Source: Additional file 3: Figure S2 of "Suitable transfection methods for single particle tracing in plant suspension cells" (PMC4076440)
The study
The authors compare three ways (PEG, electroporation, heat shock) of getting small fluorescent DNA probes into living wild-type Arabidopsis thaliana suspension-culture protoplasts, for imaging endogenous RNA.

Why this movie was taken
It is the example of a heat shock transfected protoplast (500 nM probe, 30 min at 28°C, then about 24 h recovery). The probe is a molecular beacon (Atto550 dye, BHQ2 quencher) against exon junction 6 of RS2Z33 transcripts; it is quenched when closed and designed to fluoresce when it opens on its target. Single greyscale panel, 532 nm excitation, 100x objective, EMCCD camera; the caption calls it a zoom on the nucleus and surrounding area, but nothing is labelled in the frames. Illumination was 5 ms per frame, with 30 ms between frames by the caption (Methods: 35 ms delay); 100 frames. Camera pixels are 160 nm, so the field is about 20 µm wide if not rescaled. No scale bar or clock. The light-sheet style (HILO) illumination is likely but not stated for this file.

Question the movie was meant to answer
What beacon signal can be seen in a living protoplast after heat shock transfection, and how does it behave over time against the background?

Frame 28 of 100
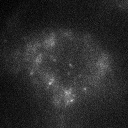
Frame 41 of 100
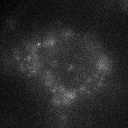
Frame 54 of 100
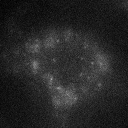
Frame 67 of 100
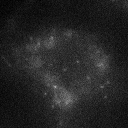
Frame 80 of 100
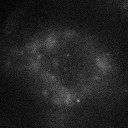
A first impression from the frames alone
A few fixed interior addresses signal, fall silent and signal again, including one seen at both ends of the movie. Frames: the central site is lit in frames 17-19, settles about 0.2 µm away from frame 22, flickers, and is seen again after a dark interval around frames 52-54. The inner-edge site is visible from frame 1 and is at the same place, within about 0.1-0.2 µm, in frame 97. A third point holds position in frames 69-87, and in frame 100 a weak, diffuse signal lies within about 0.3 µm of it. Knowledge: a freely diffusing oligonucleotide would leave such a spot within milliseconds. Inference: either one beacon blinks or opens and closes at a tether, or different probes bind a reusable site in turn (chromatin, speckle, nuclear body). Exchange would be the more interesting case, because it would make these sites docking points. One cell cannot separate the two.

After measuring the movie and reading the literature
Fixed beacon spots in a plant cell flicker
In one living plant cell, three places inside the probable nucleus hold fixed spots of probe light, and one of them is best read as two light sources about 0.2 µm apart, one of which goes dark and comes back, as a held, blinking probe would.

This is one movie of one cell with no control recording, so what holds the spots and why they flicker cannot be tested here. What can be tested is whether they stay put and whether they return.

A beacon free to diffuse should cross the field; one that is held should stay. Inside the dark region that the caption suggests is the nucleus, most detections are scattered, but three places collect 56, 35 and 19 frames of signal within 0.16 µm, where random placement never gave more than 8. Drift is 0.3 pixel. Fixed clusters also occur in the surrounding shell, so nothing marks them as specifically nuclear.

Return after darkness is well supported at one of the three. The central spot did not settle 0.2 µm away, as the first reader wrote. It is best read as two emitters. B lights in frame 22 and holds to about localization error until frames 62-63. A, lit in 14-19, is dark in 20-22 and relights in 6 of the next 42 frames while B is present. Most other positions at the same distance round B do not show this series, and fixed A plus B beats one freely placed emitter in 6 of 6 relit frames. The case is not uniform: frame 31 carries most of the weight, frames 25, 26 and 33 are weak alone, and A wandered about 0.3 pixel in its first epoch, when a single free emitter fits better.

The other two returns fall short. The edge site keeps its place to frame 97, but its long silence is a dimming (56 to 14 to 23 grey levels), with only one-frame dropouts. The third site is on in all frames 69-87; the frame 100 glow is 0.33 µm away and diffuse.

The edge and central sites do not vary together or with sharpness, which argues against focus or lamp changes. The plain reading is a few held beacons that blink, then bleach or leave. A held Atto550-BHQ2 hairpin is known to switch, and nuclei are reported to open beacons nonspecifically. Small clusters remain likely at the edge. Exchange at docking sites rests on one approach event in frames 20-21.

The source paper shows no fixed sites, dark gaps or dwell times in its text, four figures or supplements. The use of the result is a caution: flickering fixed spots should not be counted as separate RNA molecules.

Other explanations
1. Several beacons in a small cluster or body. For: edge site stays lit with graded dimming (56 to 14 to 23); two emitters 0.2 µm apart centrally. Against: one-frame dropouts near zero at the edge, PSF-limited width. 0.15; at the edge site it is as likely as one dye.
2. Exchange of probes at reusable docking sites. For: a spot at (71.7,60.9) in frame 20 and (71.7,63.2) in frame 21 precedes B's lighting in frame 22, with similar brightness (100, 85, 72), 1 event. Against: other mobile spots are common (about 0.6 chance visits within 1 px per 100 frames in the lower interior), and A's fast bright returns need more bright probes than are seen. 0.10.
3. One emitter hopping between A and B. For: it fits frames 25, 26 and 33 almost as well. Against: frame 31, and fixed A+B preferred in 6 of 6 frames. 0.04.
4. The site moving in and out of focus. Against: sites do not covary, little lateral drift. Local axial motion untested. 0.03.
5. Autofluorescence or a fixed optical spot. For: fixed clusters also occur in the shell, no untransfected movie at this sensitivity. Against: sites switch on at frame 14, 22 or 69 independently. 0.03.
Chance revisits cannot produce the three site clusters.

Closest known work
Nearest: PMC7643006 (passages opened), super-beacons: same Atto550/BHQ2 pair on a hairpin, held probes switch on and off. Differs: designed 3 bp stem, coverslip or antibody labelling, not plant, not nuclear.
PMC5431543 (passages opened): says DNA and 2'-O-methyl beacons give false positives mainly in the nucleus through degradation or nonspecific binding; single spots tracked in HeLa. Differs: modified probes, repeat targets.
PMC7702005 (passages opened): review saying the nucleus is the main region of nonspecific opening.
PMC4333372 (passages opened): oligonucleotide-labelled mRNPs in insect nuclei, an immobile fraction and mobility switching. Differs: always-on dyes, no flickering address.
Left as new: only the description of flickering fixed spots in one Arabidopsis protoplast; no plant equivalent turned up in the searches made, which are limited to titles and abstracts.

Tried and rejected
Third site returning in frame 100: not shown (2 px away, broad). Central spot simply settling 0.2 µm away: rejected, A relights while B is on. Edge site fully silent for a long period: not shown. Faint site at (80.7,74.3): 10 detections, no more than the jitter null, steady dim average. Loose cluster near (70.9,59.4): early hits scatter 0.8 px, not a proven revisit. Interior-only fixed sites: not supported, the shell clusters too. Focus, lamp jitter and drift do not explain the flicker. Few non-site detections in the upper interior (5 against 129): nucleolus or uneven light, not pursued.

